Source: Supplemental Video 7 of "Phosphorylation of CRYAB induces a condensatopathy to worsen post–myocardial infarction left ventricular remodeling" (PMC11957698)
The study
The authors ask whether phosphorylation of CRYAB at serine 59 affects how the protein behaves in cells and in the heart after myocardial infarction. They use human tissue, mice and cultured cells.

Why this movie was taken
It is part of a light-activated "optoDroplet" assay comparing CRYAB variants. Live HEK293A cells were transfected with CRYAB fused to mCherry and Cry2, a plant protein that responds to blue light, and imaged 24 h later by confocal microscopy (40x oil objective, 37°C). A 488 nm laser activates Cry2; a 561 nm laser images mCherry. Red shows where the fusion protein is. From the order in which the text cites the videos, the variant here is S59A (serine 59 changed to alanine, cannot be phosphorylated at that site); the frames carry no label to confirm this. Single panel. The paper's analysis compares 0 and 300 s of blue light; no clock is printed and the frame interval is not given. Scale bar 20 µm.

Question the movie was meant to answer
Does the distribution of this CRYAB variant in the cells change during blue-light exposure, and if so, how?

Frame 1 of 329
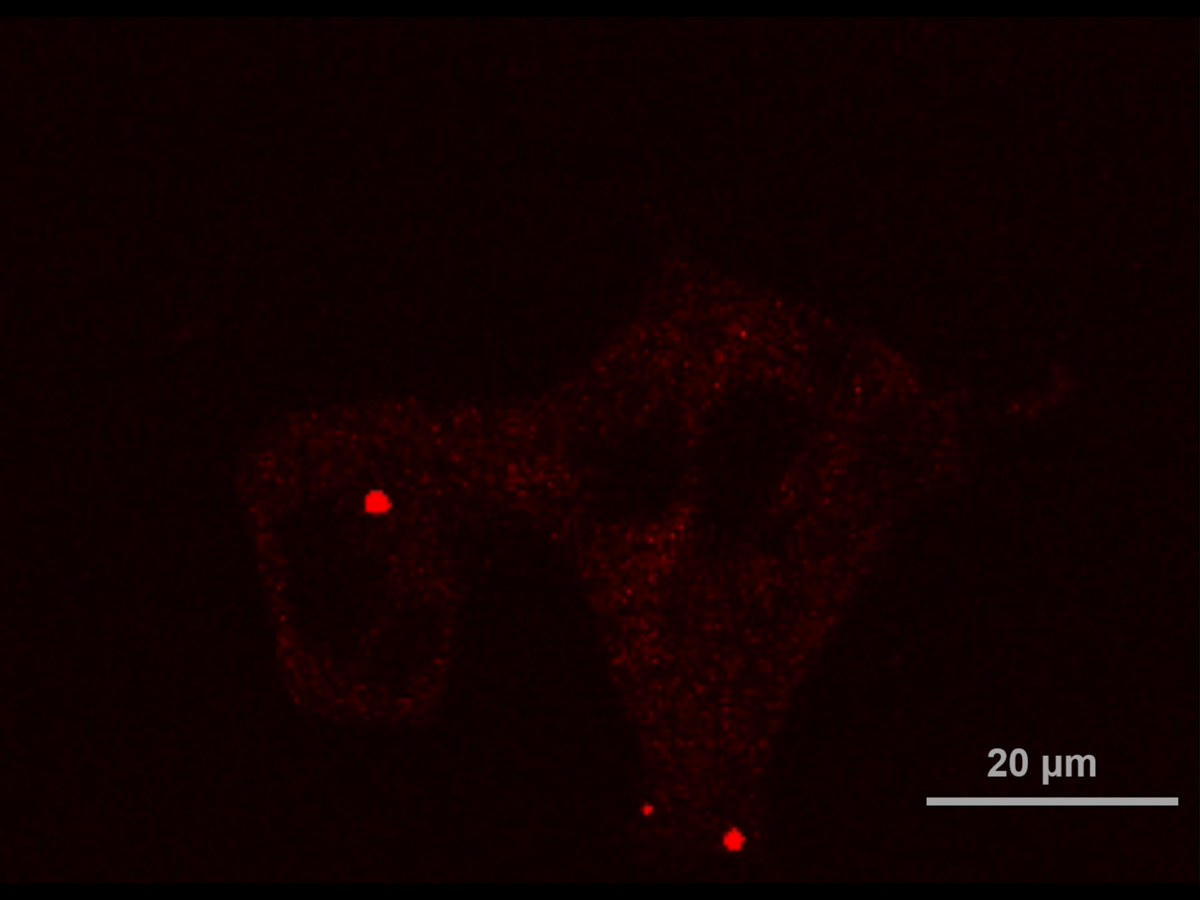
CRYAB is a small heat-shock protein that binds partly unfolded clients and keeps them from clumping, and it normally exists as large, exchanging oligomers. Here each CRYAB is fused to mCherry, which reports its position, and to Cry2, which self-associates under blue light but, alone in the cytosol of other cells, forms no clusters large enough to see (PMC5601944). Light therefore raises the fusion protein's valency on demand, and the assay asks whether CRYAB's own weak contacts then carry it into condensates. If this is S59A, as the video order suggests, serine 59 cannot receive the phosphate that stress kinase signalling adds; purified S59A forms slightly larger oligomers than wild type (PMC12204343).

In this opening image most of the protein is dispersed: these connected or touching HEK293A cells carry dim mCherry signal throughout the cytoplasm, about 1.5 times denser in a zone against the lower border of the nearer nucleus in the larger mass than further down the cell. The large dark ovals are probably nuclei that largely exclude the fusion. The fine graininess may be mostly detector noise at low signal. Three compact bodies already stand out, one beside the apparent nucleus of the left cell and two near the narrow end of the larger cell mass. They probably formed before this image, through overexpression, ambient light or aggregation; one image cannot tell liquid droplets from solid aggregates.

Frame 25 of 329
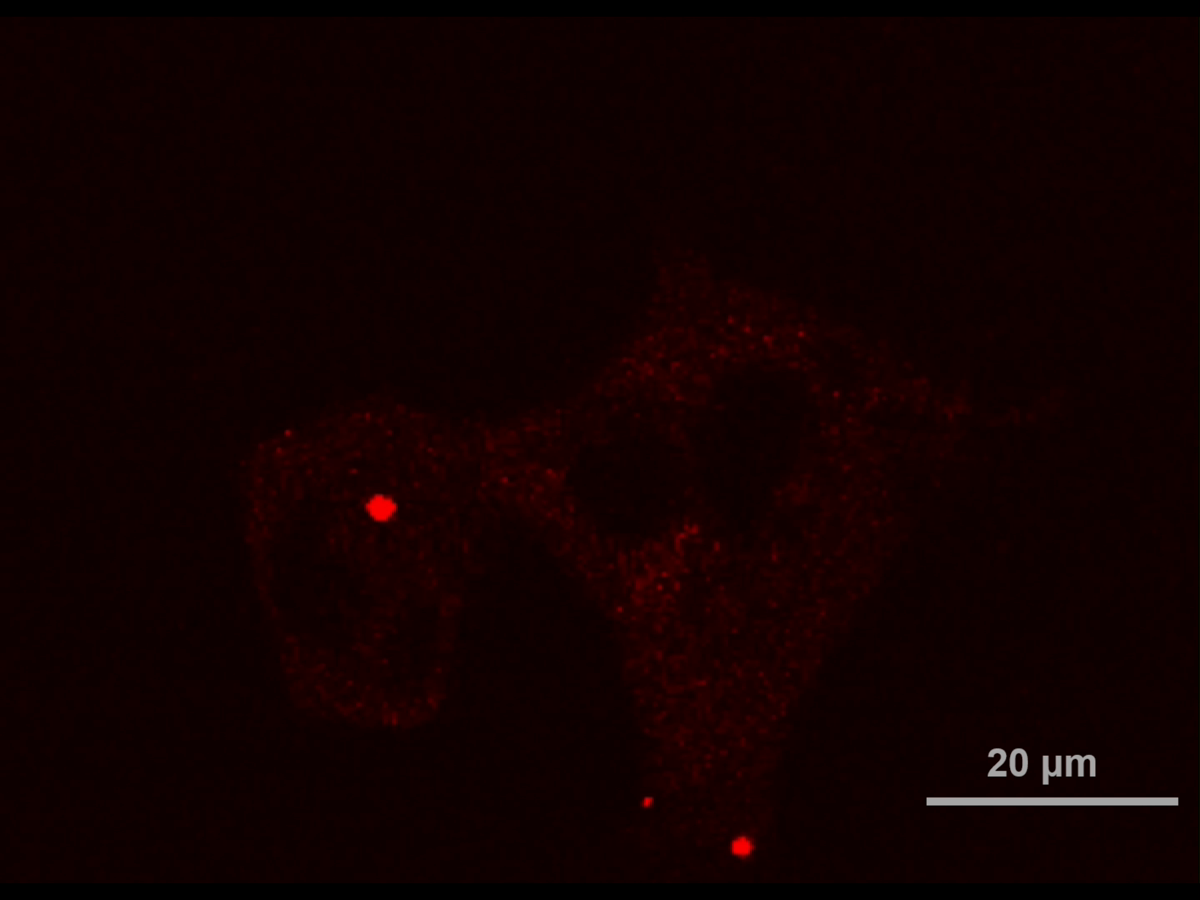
The CRYAB fusion has not visibly reorganised: most of it stays dispersed in the cytoplasm, no new compact body has appeared, and the denser zone below the nearer nucleus of the larger mass is unchanged. If Cry2 is already being activated, the clusters it nucleates are still too small to resolve, or CRYAB's own contacts are not yet enough to carry them into larger condensates. A faint point above the nuclei, near the upper edge of the larger mass, keeps its place through the images of this interval. It also marks a bright spot in the opening image, so it is a small standing concentration, perhaps vesicle-bound or client-bound protein, and not new nucleation.

The three old bodies all jump by about 0.6-0.9 µm between the opening image and the next, the cells themselves shift by about 0.4 µm, and the presumed nuclei suddenly look clearer; after that the bodies hold within about 0.3 µm. The change is too abrupt and too shared to read as transport, and suggests a break in the recording or a refocus. The left cell's body looks about 0.2 µm wider across the same step, so that is not evidence of recruitment either.

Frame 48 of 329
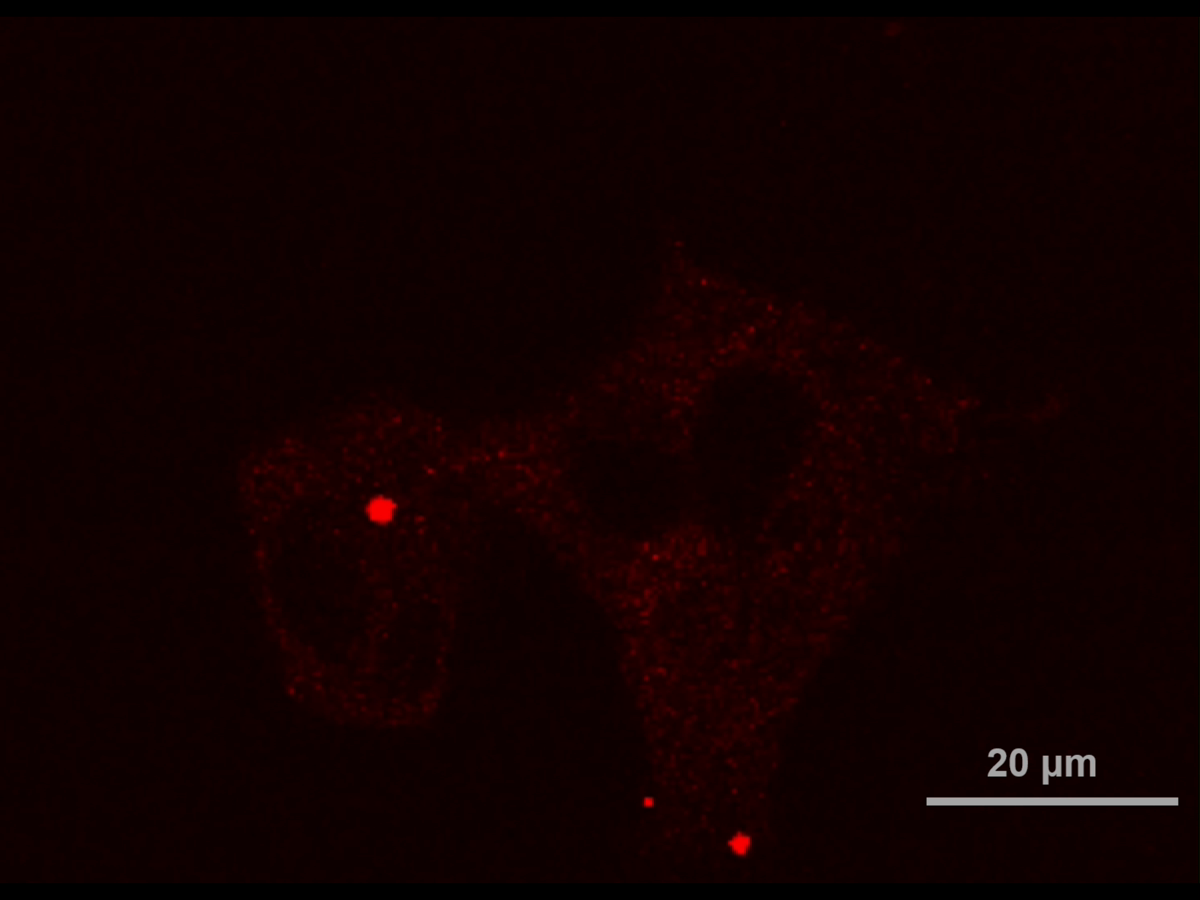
The CRYAB fusion still has not condensed visibly: it remains dispersed through the cytoplasm, with no lasting new body and no clear loss of dispersed signal. If Cry2 is active, its light-driven clustering has probably not yet taken this protein past the threshold for resolvable condensates. Low expression, weak CRYAB contacts or clusters below the resolution limit could each explain that. Most of the grain rearranges between distinct images, and a faint bright streak in the bridge between the cells appears only at the end, so neither counts as assembly; some successive frames also seem to repeat one image, so persistence across those is not evidence.

The three older bodies neither grow measurably nor fuse, giving no sign that they are drawing in much dispersed CRYAB, although saturation would hide added brightness. The larger body at the narrow end moves by only about 0.3 µm, which fits local cytoplasmic jostling without directed transport.

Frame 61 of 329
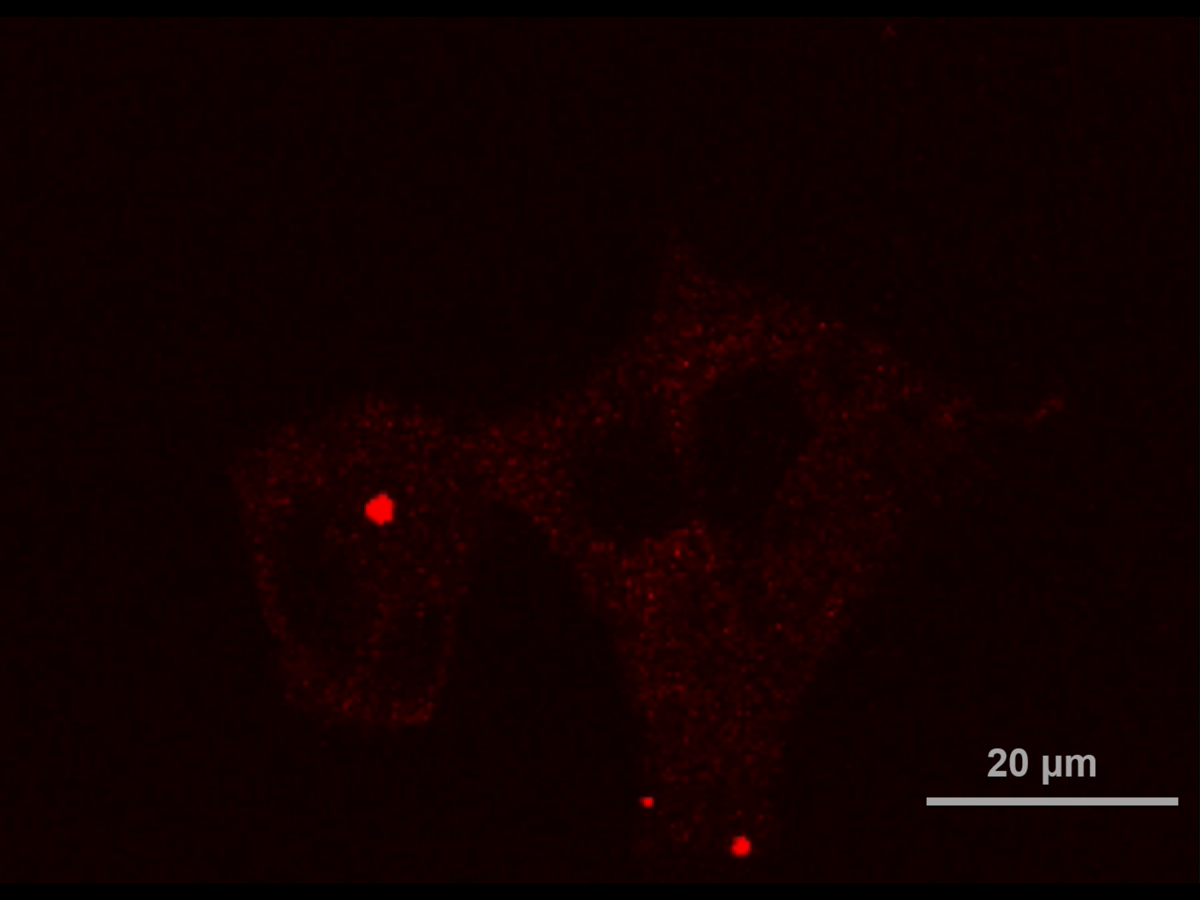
The CRYAB fusion remains mostly dispersed in the cytoplasm, with no lasting new condensate. Any Cry2 clusters forming under blue light are still too small, sparse or short-lived to resolve. The bright streak in the bridge between the cells has gone, which supports not counting it as assembly, and most specks do not hold their positions between distinct images. One exception is a faint point above the nuclei of the larger mass, about 2.5 µm from the standing point noted earlier. It stays within a fraction of a micrometre through the distinct images of this interval without clearly brightening, so it looks like a second small fixed pool and not a growing condensate.

The three older bodies persist without fusing. The larger one at the narrow end looks slightly smaller and rounder, but a small focus change could do that, so it shows neither dissolution nor liquid-like rounding. There is still no sign that these bodies are drawing down the dispersed pool.

The cells themselves move slightly: the left cell's upper outer corner reaches out by about 0.5 µm, and a thin process on the far side of the larger mass shows more clearly. This is probably ordinary edge movement, or the process coming into focus, rather than CRYAB condensing there.

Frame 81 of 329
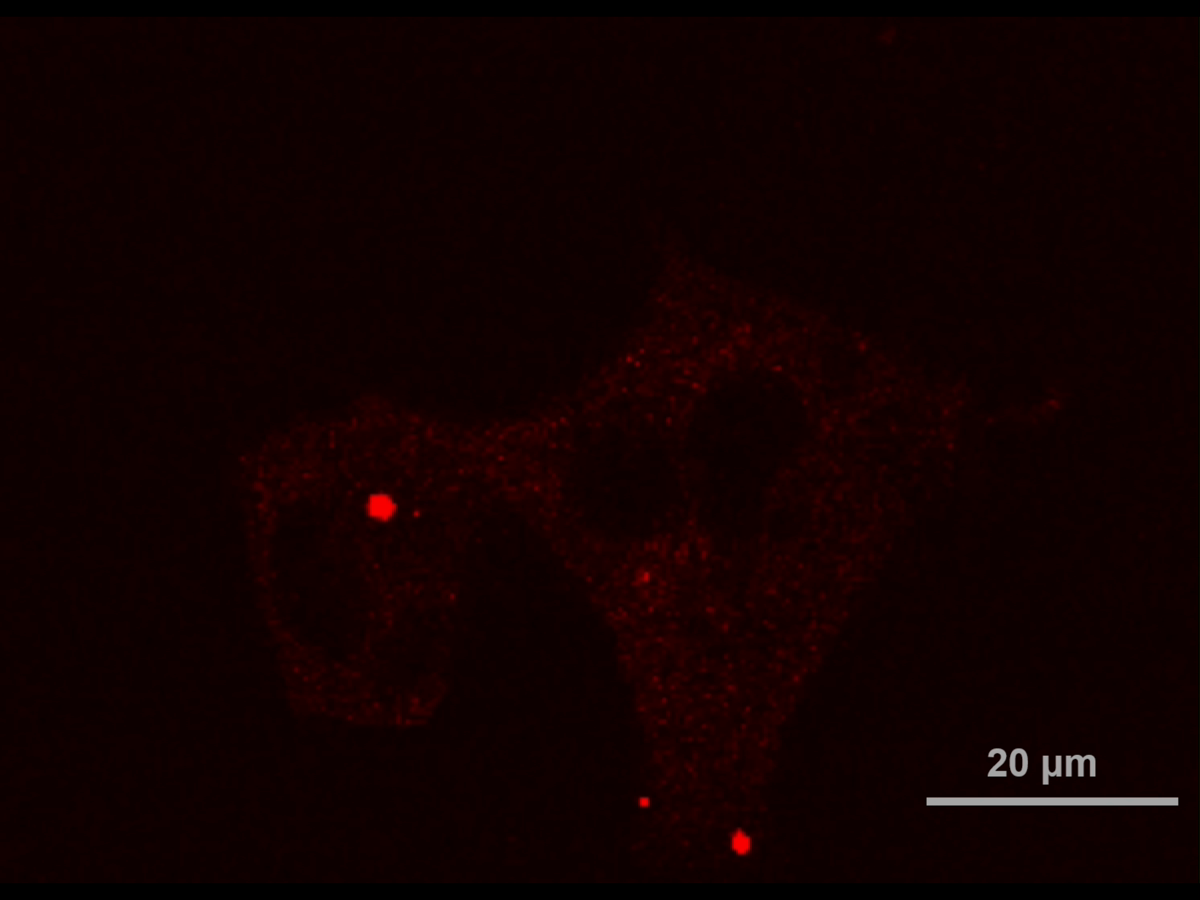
The CRYAB fusion may be starting to condense, but the evidence is one image deep. Two compact specks now stand out from the cytoplasmic grain: a small one about 3 µm from the old body in the left cell, and a brighter one in the cytoplasm just below the presumed nuclei of the larger mass. Neither was distinct shortly before. If they hold their positions, they would fit light-clustered Cry2 bringing enough CRYAB together for its own contacts to build a resolvable assembly. A noise peak, or a small older body drifting into focus, could look the same; the brighter one also lies inside the zone that has been denser from the opening image.

Most of the protein stays dispersed, with no clear depletion around either speck. The three older bodies persist without fusing or clear growth, so any new assembly is not obviously feeding them. The left cell's outer corner has pulled back by only a few tenths of a micrometre, which supports ordinary edge fluctuation rather than sustained spreading.

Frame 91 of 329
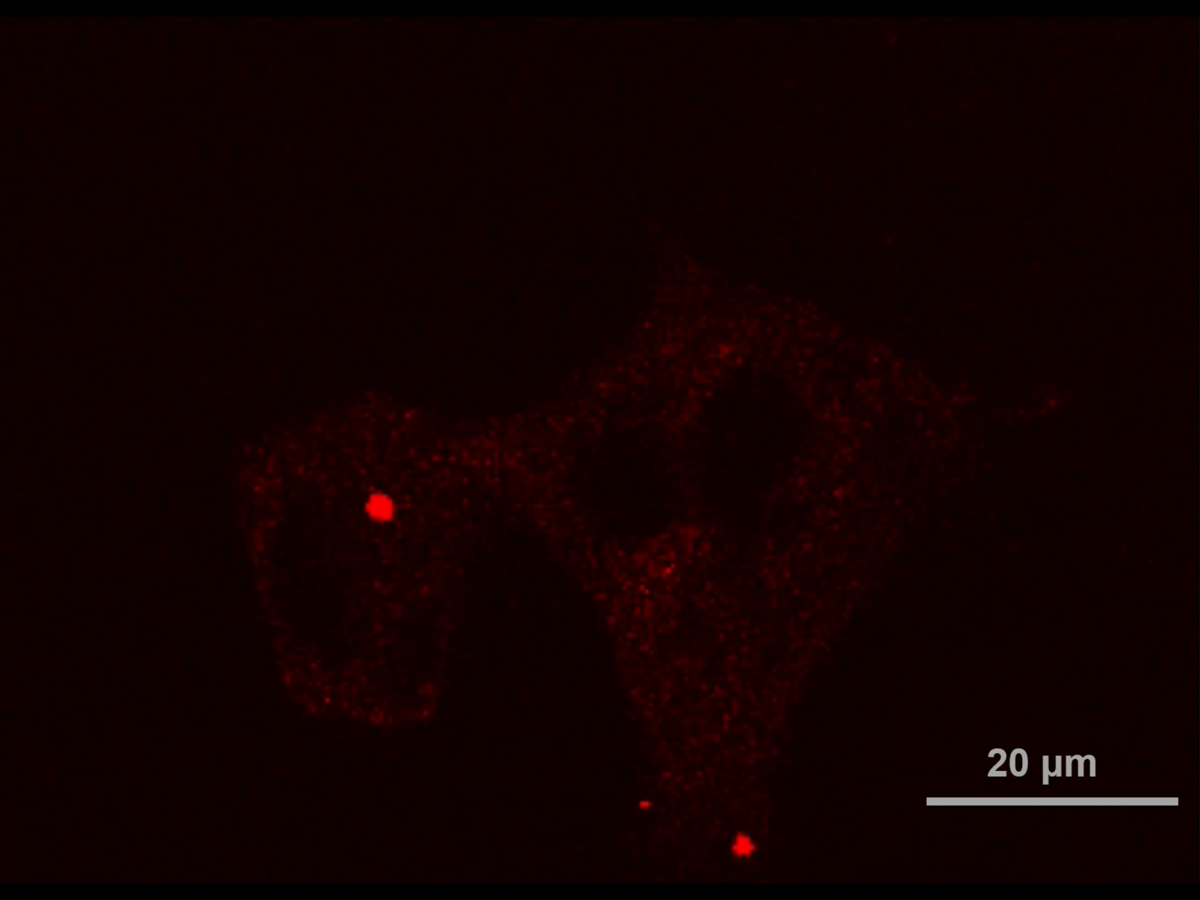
The specks that hinted at condensation last time have not lasted as discrete condensates. The one beside the left cell's old body has vanished, and the brighter one below the presumed nuclei of the larger mass has given way to a grainy patch about 5-8 µm across. So I would withdraw the left-cell speck as evidence that assembly had begun.

The patch lies in the juxtanuclear zone that was denser from the opening image, and it intensifies modestly, from about 1.5 to about 1.75 times the cytoplasm further down the cell, in two successive distinct images while its individual grains shift. CRYAB fusion may be gathering further here, either as many tiny Cry2-seeded clusters or with misfolded clients, which other cells collect near the microtubule-organising centre. Thicker cytoplasm entering the focal plane could also explain it: the small body at the narrow end dims and the outlines of the nuclei soften at the same time, suggesting a slight focus change.

Elsewhere the protein remains dispersed. The two larger old bodies neither fuse nor clearly grow, so they still show no sign of drawing down the cytoplasmic pool.

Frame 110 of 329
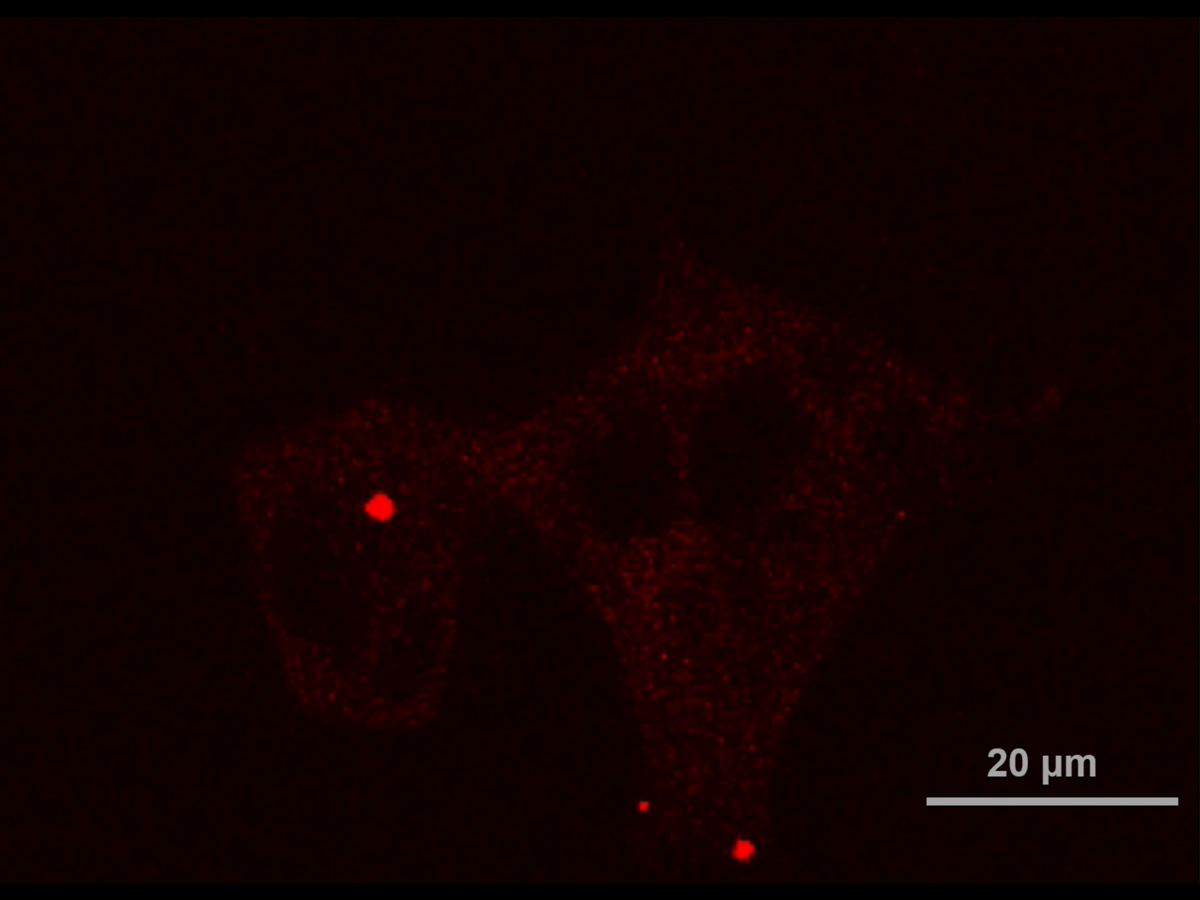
The CRYAB fusion has not consolidated beside the nuclei: the extra brightness of the grainy juxtanuclear patch lasts into this interval, then falls back to the level of the earliest images, about 1.5 times the cytoplasm further down the cell, without leaving a discrete body. The denser zone itself therefore stays; only its recent rise is lost. Its brightest grain changed position from one distinct image to the next, so no single cluster was growing there. As the patch weakens, the small body at the narrow end brightens again and the cytoplasmic strand between the two presumed nuclei sharpens. That favours a slight focus change across locally thicker cytoplasm over gathering of CRYAB, though loose, reversible clusters dispersing would look similar.

A speck near the far edge of the larger mass and another in its central cytoplasm are new, but each is supported by only one distinct image, so neither is yet a condensate. The three old bodies persist separately, the larger one at the narrow end shifting about 0.3 µm toward the tip. Most of the fusion remains dispersed, so any Cry2 clustering has still not produced lasting, resolvable assembly.

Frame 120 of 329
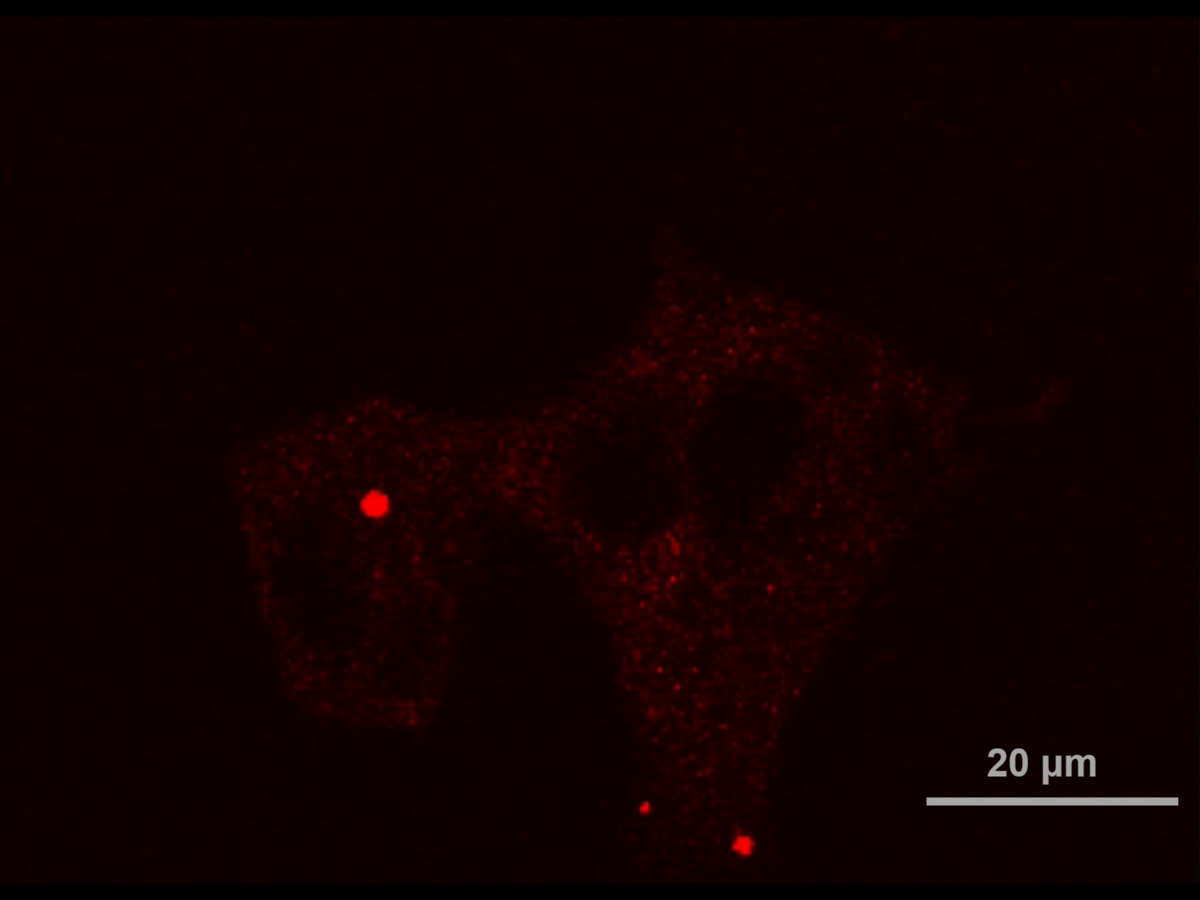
The CRYAB fusion is again somewhat brighter in its standing zone beside the presumed nuclei of the larger mass, about 1.65 times the cytoplasm further down the cell. The extra signal returns first as a short streak against the nuclear border, then as a broader grainy area, then as several elongated grains. The region persists across distinct images while its grains do not. That weakens a single passage of thick cytoplasm through focus and fits a permanent juxtanuclear zone where the fusion is denser, perhaps as small, mobile Cry2 clusters or bound to clients. A constantly thicker part of the cell, sampled noisily, would look much the same, and the strand between the nuclei also changes, so focus still varies.

The two specks I flagged as new have not held their positions, and I drop them as condensates. The old bodies stay separate without clear growth. The left cell's body shifts about 0.4 µm, and the larger one at the narrow end moves back by a similar distance, probably cytoplasmic jostling. Most CRYAB remains dispersed.

